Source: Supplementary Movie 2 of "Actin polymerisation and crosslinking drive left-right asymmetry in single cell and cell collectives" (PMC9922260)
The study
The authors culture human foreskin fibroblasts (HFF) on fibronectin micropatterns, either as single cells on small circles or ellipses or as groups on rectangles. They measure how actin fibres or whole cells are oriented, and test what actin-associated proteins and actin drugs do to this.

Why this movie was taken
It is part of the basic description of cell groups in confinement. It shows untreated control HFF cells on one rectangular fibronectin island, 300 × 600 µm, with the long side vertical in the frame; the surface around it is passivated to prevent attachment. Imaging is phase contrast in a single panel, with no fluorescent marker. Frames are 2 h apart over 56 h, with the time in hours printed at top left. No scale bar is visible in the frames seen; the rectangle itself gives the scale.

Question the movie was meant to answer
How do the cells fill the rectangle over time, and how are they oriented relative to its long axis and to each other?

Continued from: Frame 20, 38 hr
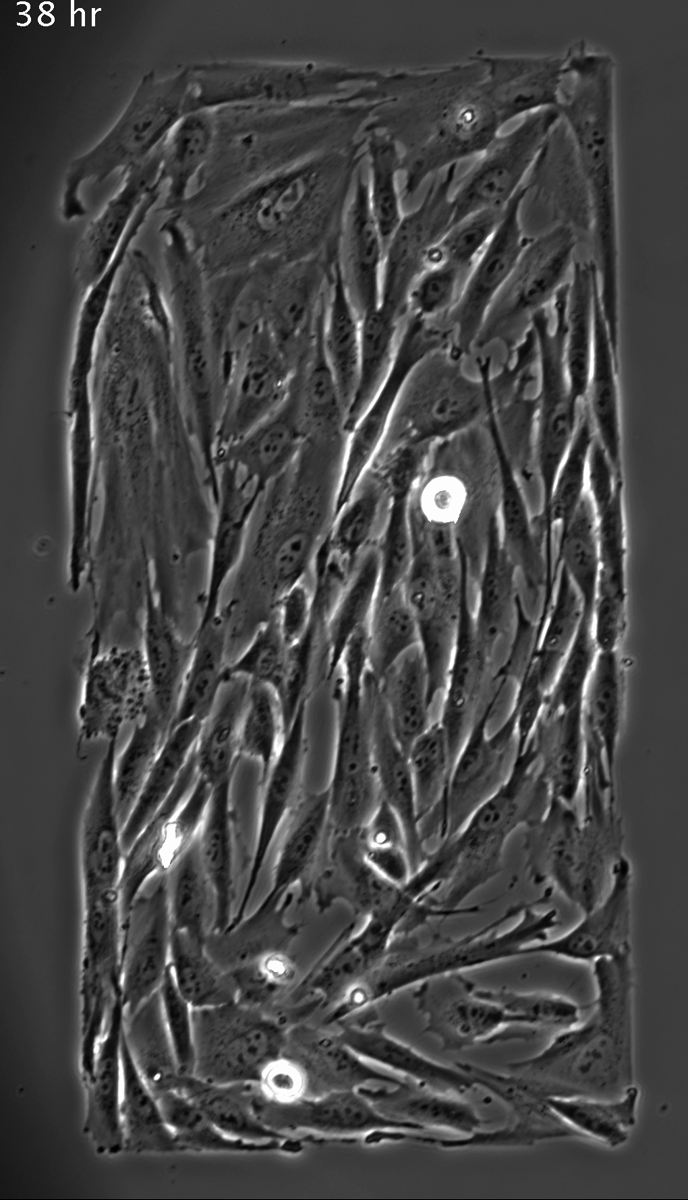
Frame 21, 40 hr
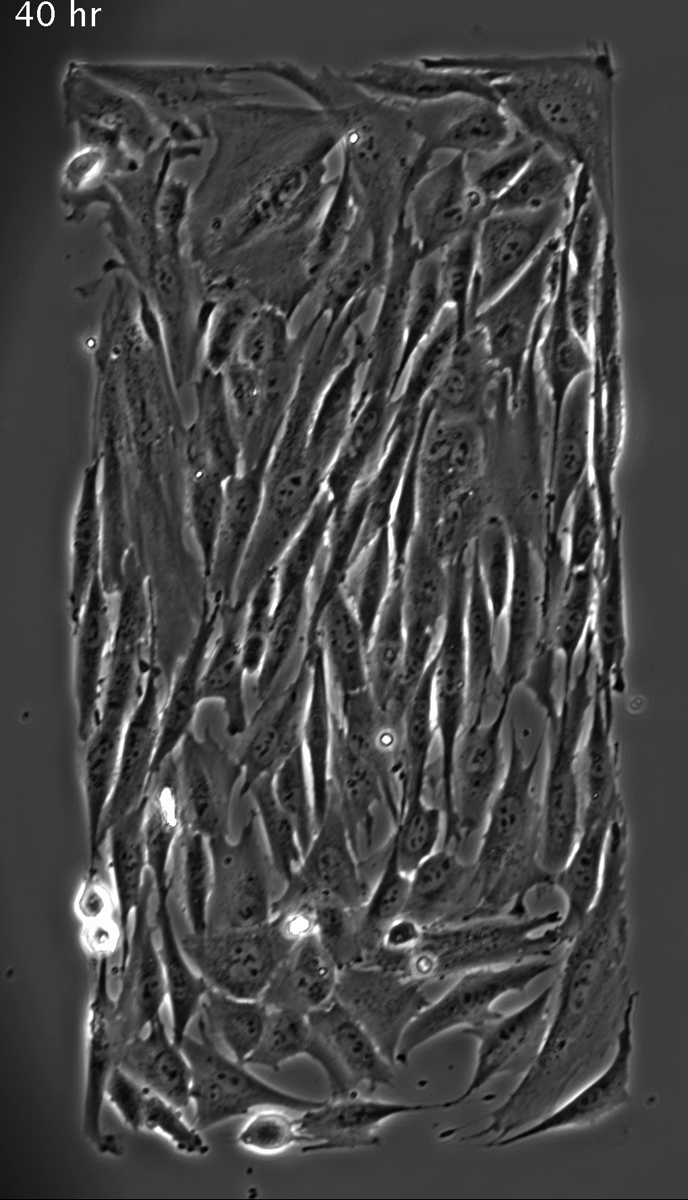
The fibroblasts are extending the steep up-right alignment as dividing cells rejoin the sheet. Through the upper centre, spindles have closed up side by side, and the domain now runs almost unbroken into the lower half. Its lean is clearest left of and at the midline, while cells toward the right border stand more upright. Crowding and contact between neighbours probably maintain this packing.

Both cells rounded at 38 h have left those sites. Right of centre, a broad, flat, granular area covers the site, with two nuclei lying close together inside it. They could be fresh daughters whose shared border is not visible, or one cell whose cytokinesis failed. Near the bottom, two small adjoining cells, probably daughters, have respread there without elongating, so division adds density before it adds order. A touching rounded pair on the lower left border looks like late cytokinesis; cells rounding at the upper left corner and bottom edge may be in mitosis. The granular cell has gone, fate unknown.

At lower right, several crosswise cells have given way to broad ones leaning up to the right, shifting the bare area toward the bottom edge. The upper left border has thinned, so coverage still fluctuates.

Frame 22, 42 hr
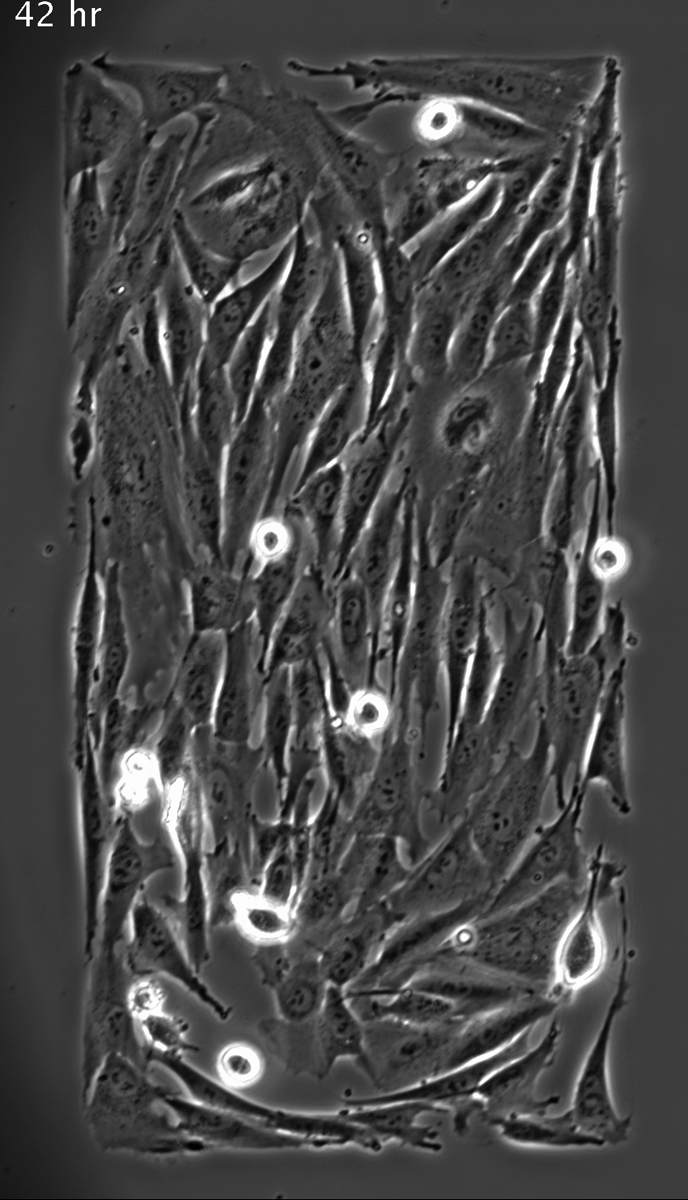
The fibroblasts are in their largest burst of rounding yet: about seven smooth, bright cells are scattered from the top edge to the bottom, including a tethered, teardrop-shaped one by the lower right border. Most are probably mitotic, so proliferation is continuing despite the crowding. A bright two-lobed body at lower left could be a late division with blebbing or a dying cell, and a granular one below it looks more like death.

Rounding cells and retracting neighbours have probably opened the new bare area at lower left, where one spindle trails a thin process. The border pair and the corner and bottom-edge cells from 40 h have left their sites. Elongated cells now line those edges, consistent with respreading, and the thin upper left border has refilled.

In the upper right, mixed polygonal cells have given way to parallel spindles leaning up to the right. A few upper-centre cells lean oppositely, and bottom-edge cells stay crosswise, so alignment is still regional.

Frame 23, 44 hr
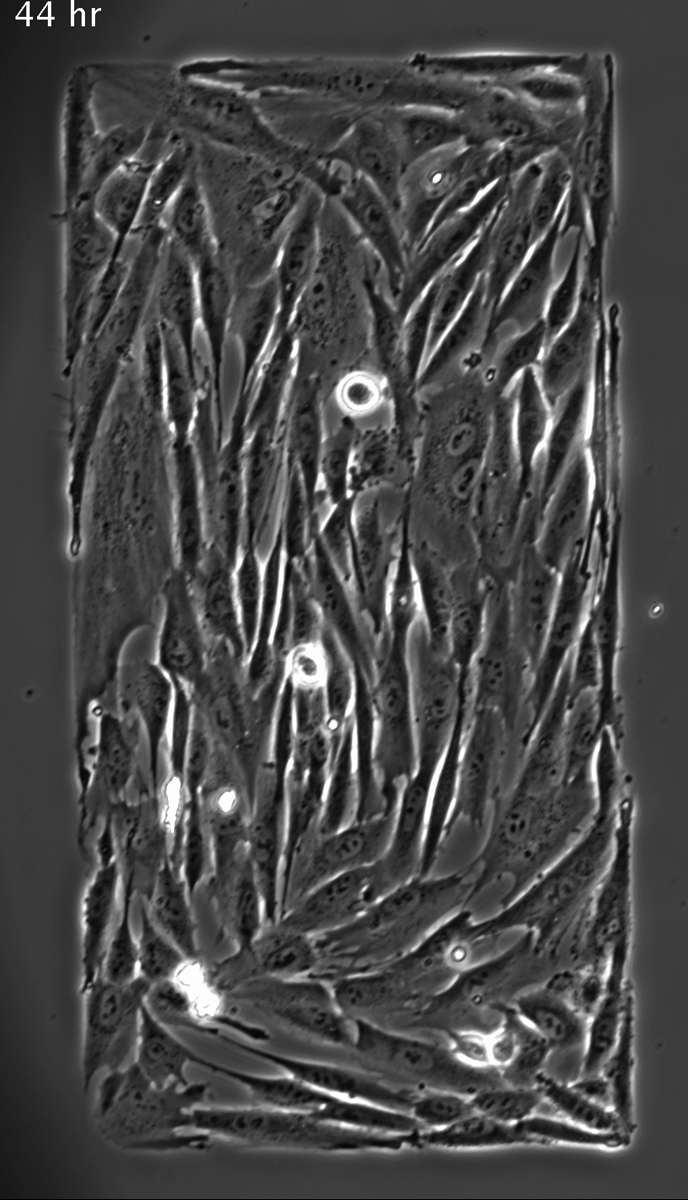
The fibroblasts are leaving the mitotic burst and respreading into the space it opened. None of the smooth rounded cells keeps its 42 h site. Spread cells have filled most of the lower-left bare area, probably including daughters and neighbours moving in. Two other cells have rounded along the midline, and a touching pair near the bottom right looks like late cytokinesis.

The lower third is now organised as a fan: spindles upright above swing through an up-right lean to nearly crosswise at the bottom. Neighbour contact probably bends the orientation gradually between the long-border and short-edge directions, so the mismatch becomes a smooth turn. The up-right domain in the upper right and the opposite lean at upper centre both persist.

The lower-left two-lobed body has left its site, and a very bright clump lies farther down, probably dying cells or debris. Right of centre, the two nuclei seen close together at 40 h are now clear ovals in one broad, flat area. At 42 h they sat within a dark, thickened cell centre, and no border has formed between them in 4 h, so a binucleate cell is more likely than adjoining daughters.

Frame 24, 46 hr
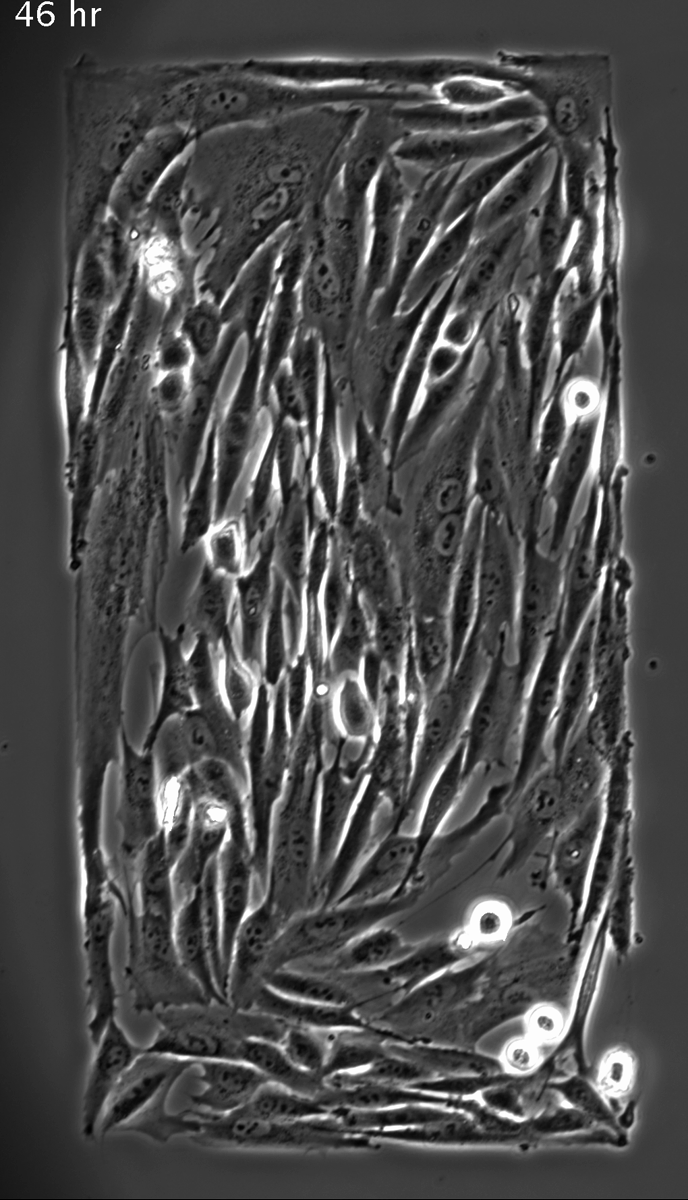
The fibroblasts are in another round of division, and rounding has loosened the fan at lower right. A smooth round cell with a small bright bleb or fragment sits there on newly exposed fibronectin crossed by thin processes. Retraction and departure of neighbours probably widened the gap too. A close round pair nearby could be new daughters, and single cells rounded at the upper right and bottom corner are probably mitotic. Two compact pairs in the upper half look like daughters beginning to respread, while spread cells occupy both midline rounding sites.

At upper centre, the opposite lean has largely given way to upright or up-right spindles. At lower left, upright cells now abut the crosswise bottom band abruptly, so the turn I called gradual is not smooth everywhere.

The two nuclei right of centre have shifted together within one broad area, favouring a binucleate cell. The lower-left clump has left its site; another bright cluster at upper left may be dying cells or debris.

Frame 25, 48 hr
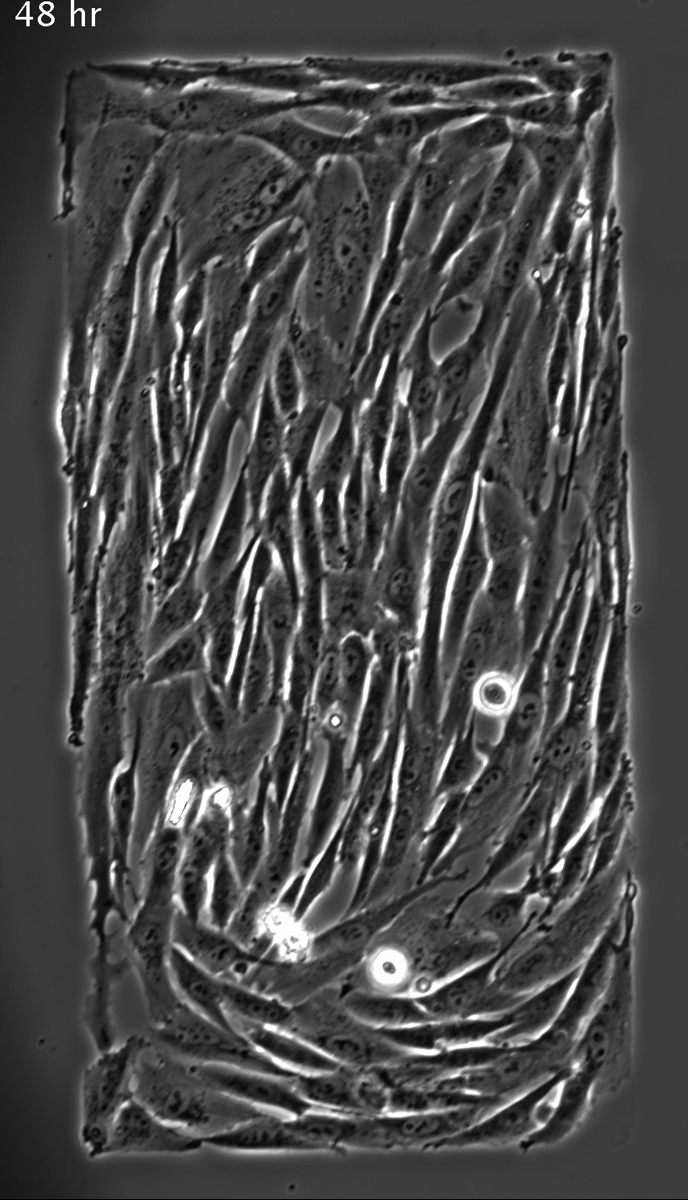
The fibroblasts are closing the gap at lower right and bending the whole bottom of the sheet into a bowl. Elongated cells now run obliquely down from the lower left, crosswise along the bottom, then up the right border, where bare fibronectin and loosely arranged cells lay at 46 h. Border guidance and neighbour contact probably curve this band together, restoring the gradual turn and partly smoothing the abrupt lower-left junction. Upright spindles still end against crosswise cells inside the bowl, a mismatch resembling the orientational defects of other crowded fibroblast cultures.

The close pair and the bottom-corner cell have left their rounding sites, where spread cells now lie, consistent with mitotic exit. Slender spindles also occupy the upper-left pair's site. A smooth cell right of centre has rounded, probably for mitosis; another, near the bottom, is either newly rounded or the earlier gap cell displaced. A granular double clump nearby may be dying.

Above, the steep up-right lean persists, while cells along the top edge lie crosswise.

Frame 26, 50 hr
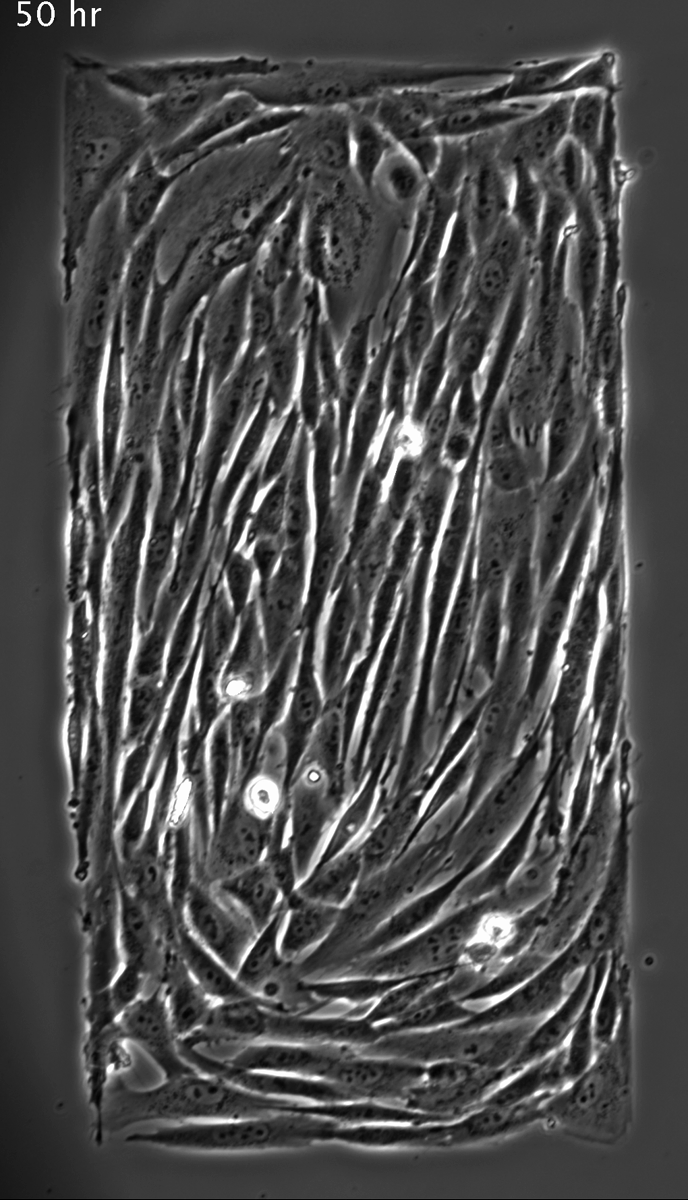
The fibroblasts are knitting the bowl into the main domain, so orientation now turns more smoothly across the lower half. On its right side, long spindles sweep from near-crosswise at the bottom, through oblique, to steep at the right border, replacing the loose cells and mismatch of 48 h. A similar arch has sharpened at the upper left, where cells curve from the long border toward the top edge around a broad, flat corner cell. Neighbour contact probably favours gradual bending over sharp corners.

The mismatch persists in a smaller area inside the bowl, where compact polygonal cells share no axis. They lie around the site the granular double clump has left; some may be recent daughters, but detachment of a dying cell also fits.

Both smooth rounded cells have left their sites, now covered by spread cells. Another at lower left is probably mitotic; the irregular bright pair at lower right could be dividing or dying. The steep up-right lean persists in between.

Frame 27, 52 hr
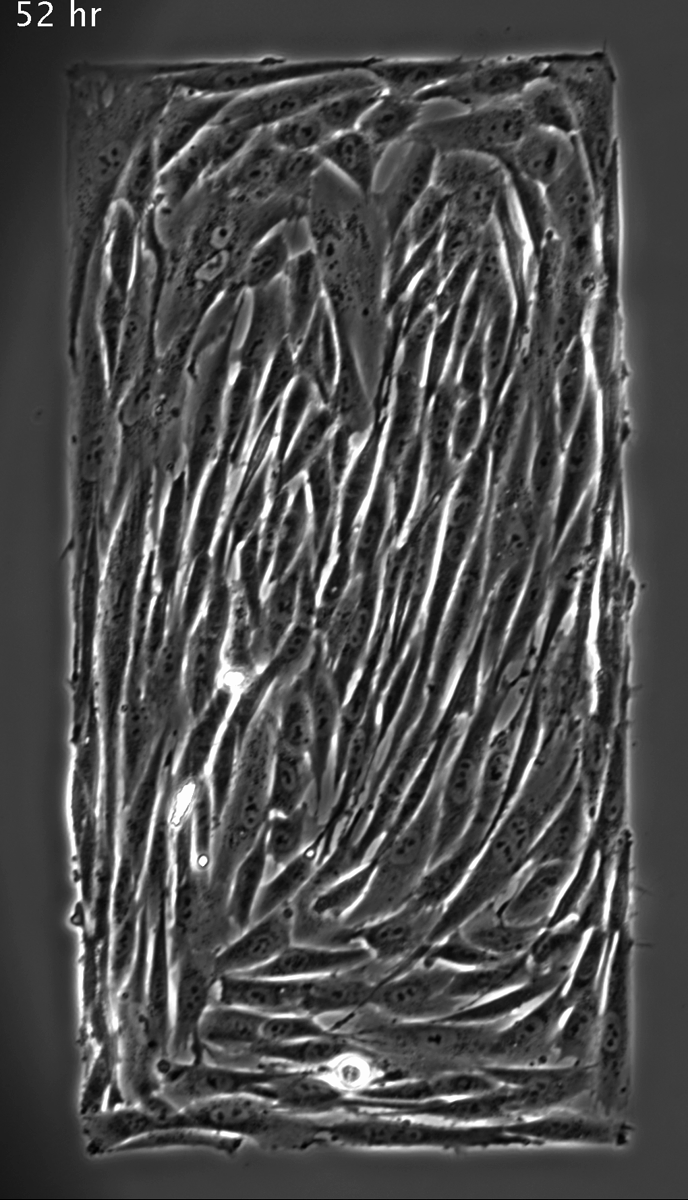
The fibroblasts are tightening their main domain, while the bowl below it keeps its smooth bend only on the right. Spindles there still swing from steep, through oblique, to crosswise, but at lower left the lengthwise border cells now end abruptly against a thicker stack of crosswise cells. The smoothing I described at 50 h was therefore temporary on that side, probably because border-guided and bottom-guided groups meet at a corner too tight for gradual bending.

Inside the bowl, more elongated oblique and crosswise cells replace most of the disordered polygonal patch. The irregular bright pair at lower right has gone, and two compact cells with clear nuclei lie there, favouring division. The rounded lower-left cell has also left its site. A new one, drawn out at both ends along the crosswise band, is probably mitotic, its retraction fibres keeping that axis.

At the top, cells now arch toward both long borders around broad, flat cells. The steep up-right lean persists through the centre.

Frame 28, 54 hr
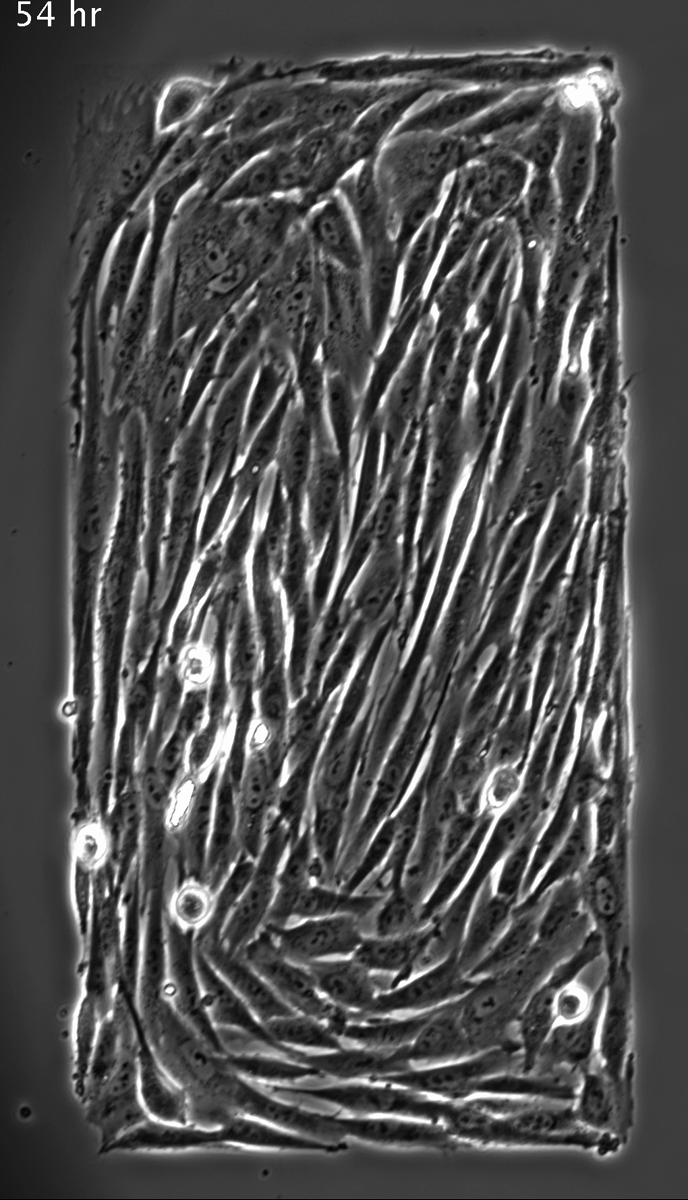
The fibroblasts have bent the lower-left part of the sheet into a continuous curve, completing the bowl on both sides. Where lengthwise cells ended abruptly against a crosswise stack at 52 h, spindles now turn from the left border, through oblique, to crosswise along the bottom. My suggestion that this corner was too tight for gradual bending therefore looks wrong. The mismatch now lies higher, where short crosswise cells meet the lower ends of the up-right spindles.

Proliferation is probably continuing: about five cells have rounded, two of them near the left border and two on the right. The rounded cell in the bottom band has gone and elongated cells cover its site, consistent with mitotic exit. The bright cluster in the upper right corner could be dividing or dying.

At the upper left, the broad corner cell has thinned to a faint, fringed sheet, probably retracting, while neighbours arch diagonally across the corner. The central up-right lean persists.

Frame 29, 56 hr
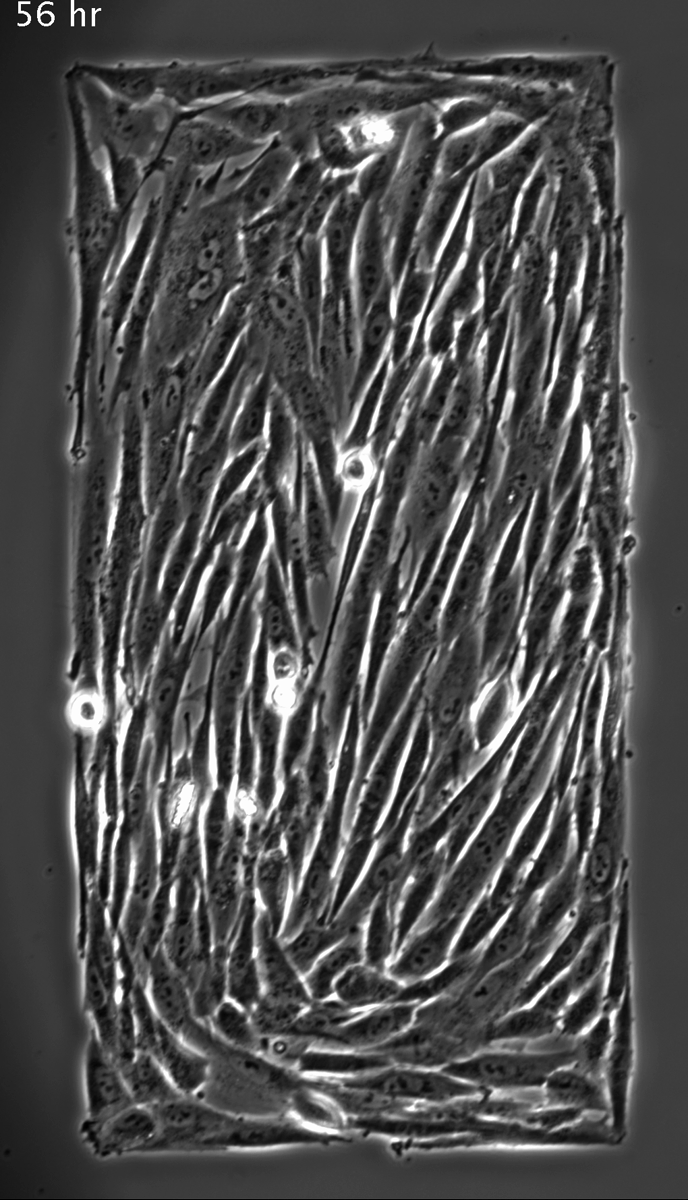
The fibroblasts end the movie as a nearly confluent sheet, with the steep up-right lean dominating the centre and right. Its spindles now reach farther into the bowl, where several short crosswise cells lay at 54 h, so the mismatch has shrunk toward a few compact polygonal cells near the bottom. Neighbour contact probably extends the shared axis downward, while the short edge still holds bottom cells crosswise.

The order remains incomplete. Left of the midline, a wedge of oppositely leaning cells keeps a small chevron, and bare fibronectin has opened in the lower-left curve I called continuous. A concave-edged cell now spans the upper-left corner, where the faint sheet had thinned.

The rounded cells of 54 h have mostly left their sites. A bright touching pair left of centre could be dividing or dying; smooth cells at the left border and near the midline are probably mitotic. One island's consistent tilt suggests, but cannot establish, a left-right bias.

